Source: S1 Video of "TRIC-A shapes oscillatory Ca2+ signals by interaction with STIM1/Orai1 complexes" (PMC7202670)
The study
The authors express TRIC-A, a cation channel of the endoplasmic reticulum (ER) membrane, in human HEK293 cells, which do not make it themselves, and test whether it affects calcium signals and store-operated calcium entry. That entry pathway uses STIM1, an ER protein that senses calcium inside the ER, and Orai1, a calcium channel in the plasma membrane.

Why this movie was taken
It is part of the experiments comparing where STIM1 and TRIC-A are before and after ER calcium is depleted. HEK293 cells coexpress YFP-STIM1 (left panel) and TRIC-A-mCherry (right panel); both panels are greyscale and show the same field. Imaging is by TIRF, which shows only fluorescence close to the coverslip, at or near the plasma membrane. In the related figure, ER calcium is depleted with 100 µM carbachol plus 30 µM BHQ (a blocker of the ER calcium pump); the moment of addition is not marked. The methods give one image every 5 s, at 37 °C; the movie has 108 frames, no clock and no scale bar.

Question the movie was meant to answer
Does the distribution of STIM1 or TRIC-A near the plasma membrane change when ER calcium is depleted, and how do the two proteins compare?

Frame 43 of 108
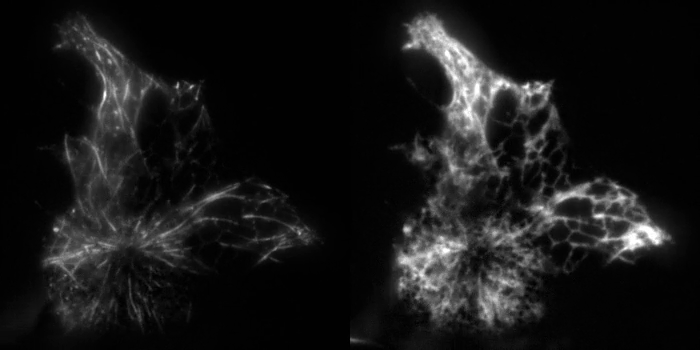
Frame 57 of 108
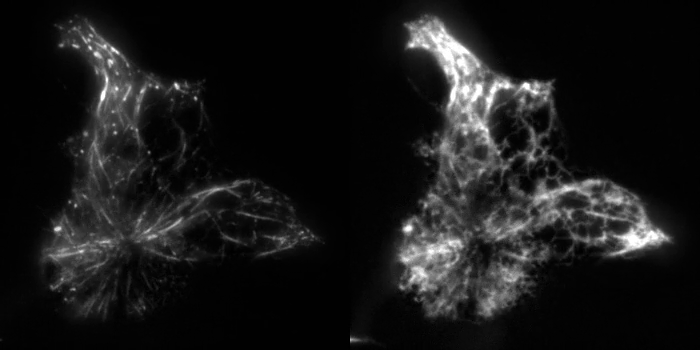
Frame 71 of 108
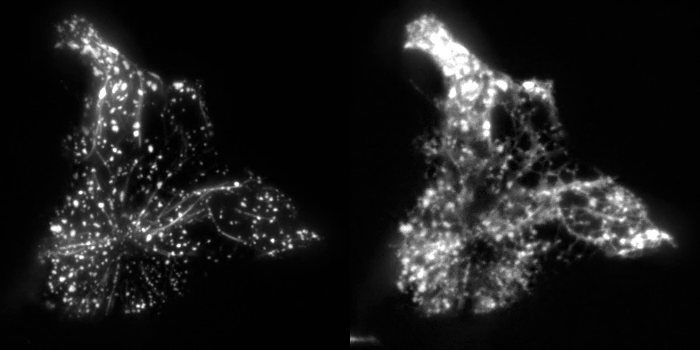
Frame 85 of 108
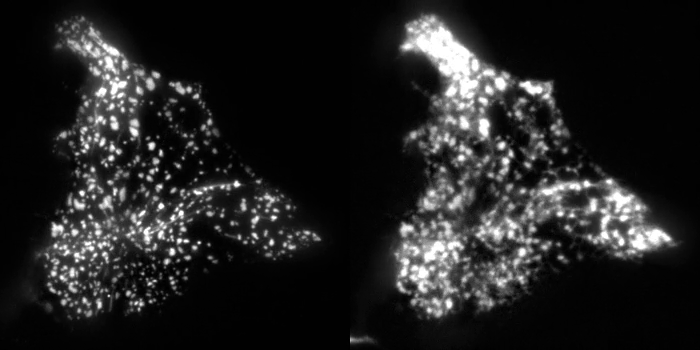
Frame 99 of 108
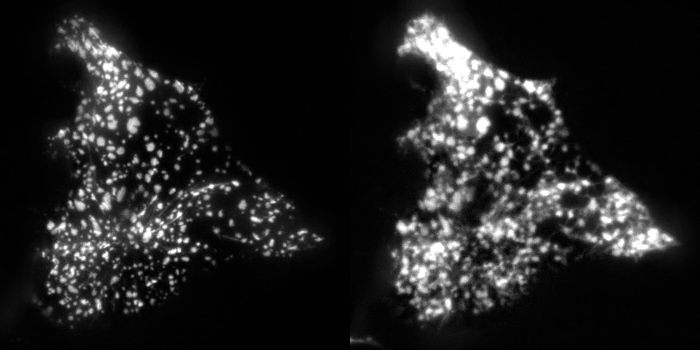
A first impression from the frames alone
TRIC-A leaves a continuous ER network and gathers at STIM1 puncta with no visible lag. Seen: between frames 62 and 77 TRIC-A spots appear across the arm, body and side extension at the same places and over the same frames as STIM1 puncta, while the TRIC-A mesh fades. The earlier notes measured half-rise times about one frame apart at single puncta, with TRIC-A not later. Known: STIM1 oligomers are trapped at ER-plasma membrane junctions through their own tail, and a generic ER protein need not enrich there. Inference: TRIC-A may travel with STIM1 as a complex, be selectively retained in junctional ER, or simply become visible because STIM1 pulls bulk ER into the TIRF layer. The lack of a lag argues against slow secondary recruitment but does not separate these options.

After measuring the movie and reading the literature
TRIC-A gathers with STIM1 as stores empty
In one filmed cell, the ER channel protein TRIC-A brightened at 189 of 209 measurable STIM1 spots with no measurable delay after STIM1, but its ER network did not disappear, and the source paper already reports this clustering and shows that an ordinary ER marker also redistributes with STIM1.

The claim kept is narrow. In one cell, TRIC-A brightened at 189 of 209 unsaturated STIM1 puncta during store depletion, and as a population it was not later than STIM1. What would separate binding from passive ER entry, an ER marker followed at the same puncta, cannot be run: there is no marker movie.

Both proteins start as ER structures; spots appear mainly between frames 64 and 80. Core TRIC-A rose from 57 to 129 while points away from puncta stayed at 26-25. Gains occurred in mesh (32/34), arm (22/25), body (74/85) and side extension (9/11), after excluding 126 of 335 puncta for clipping.

The median lag over 186 puncta is -0.24 frame, with an interval spanning zero. Cross-correlation gives -0.10 frame and recovers imposed delays of one, two and four frames. Against strict simultaneity, the mean is -0.99 frame with a tail towards TRIC-A first, mostly in the body, and only 110 of 186 puncta agree within two frames. A late arrival is excluded; a small lead is not.

'Leaves a continuous ER network' is not supported as written. Non-puncta ridges fall 6-16% by region from just before depletion, arm and extension stay above the start of the movie, and the mesh recovers. Fine-scale correlation with STIM1 was already 0.76-0.79 before depletion and reached only 0.85. STIM1 becomes more concentrated than TRIC-A (4.95 against 2.75).

Bleed-through is bounded by one edge location: 0.12-0.32 against a median of 0.69. It may contribute to weak spots. TRIC-A alone does not cluster in S2; late-selected spots there gain little (23.5 to 31.7) compared with S1 (12.0 to 80.8).

The source paper reports the clustering from this movie and the ER-marker control: mCherry-ER-3 also redistributes with STIM1. Fig 7 draws TRIC-A travelling with STIM1. Selectivity rests on Mander's, FRET and Co-IP, all present at rest. My inference is mixed: ER entry driven by STIM1, as in known cortical ER expansion (PMC4406124), plus some retention of TRIC-A. SARAF behaves differently, dissociating from STIM1 by 30 s and then rebinding (PMC4828706).

Only the lag estimate is unplotted in the figures opened, and either mechanism predicts it. The finding is in the source paper, and of low interest.

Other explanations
(1) Bulk ER entry alone: about 25%. For: ER-3 redistributes; STIM1 expands cortical ER (PMC4406124); unequal enrichment. Against: FRET, Co-IP, Mander's gap; no TRIC-A clustering without overexpressed STIM1 does not discriminate.
(2) TRIC-A moving mainly as a STIM1 complex, little bulk effect: about 10%. For: Co-IP/FRET, correlated contrast gains (r 0.71), no lag. Against: marker redistribution, TRIC-A enrichment 2.75 vs 4.95, gain ratio varies and is lower where TRIC-A is abundant (0.60 vs 0.83).
(3) Slow secondary recruitment: about 1%. Population lag is zero or slightly negative.
(4) YFP bleed-through as main cause: about 2%. R/L 0.12-0.32 at the edge test against 0.69; S2 has no YFP, so its lack of spots does not exclude this. Separate 514/561 nm excitation.
(5) Focus, drift or display scaling: about 2%. Non-puncta TRIC-A flat while puncta double; whole-panel TRIC-A rose about 12-24% from frame 1 before most puncta, unexplained.

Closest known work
Nearest: PMC7202670 (source, opened): same cell and result, with marker, TRIC-A-alone, FRET and Co-IP controls. Left as new: only a per-punctum lag estimate in one cell.
PMC4406124 (passages opened): STIM1 expands cortical ER on depletion; no TRIC-A.
PMC6408583 (passages opened): STIM1, Sec61beta and KDEL at ER-PM contacts in HEK293, including E-syt1 during refilling; no TRIC-A.
PMC6125598 (passages opened): IP3R recruited to STIM1 puncta after agonist; names SERCA, SARAF and junctate as other recruits.
PMC4828706 (passages opened): SARAF is bound to STIM1 at rest, dissociates by 30 s of depletion and then rebinds by 120 s; an ER regulator with a different time course, measured by PLA and Co-IP rather than TIRF spots.

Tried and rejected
TRIC-A lead: mean -0.99 frame and p 0.046, but the median CI spans zero, the cross-correlation gives -0.1 frame, and puncta in a cell are not independent; not claimed. Wholesale mesh loss: not found. Neighbour glow as bleed-through control: slope 0.24-0.49, but that cell may contain TRIC-A. Gain ratio as stoichiometry: too noisy.

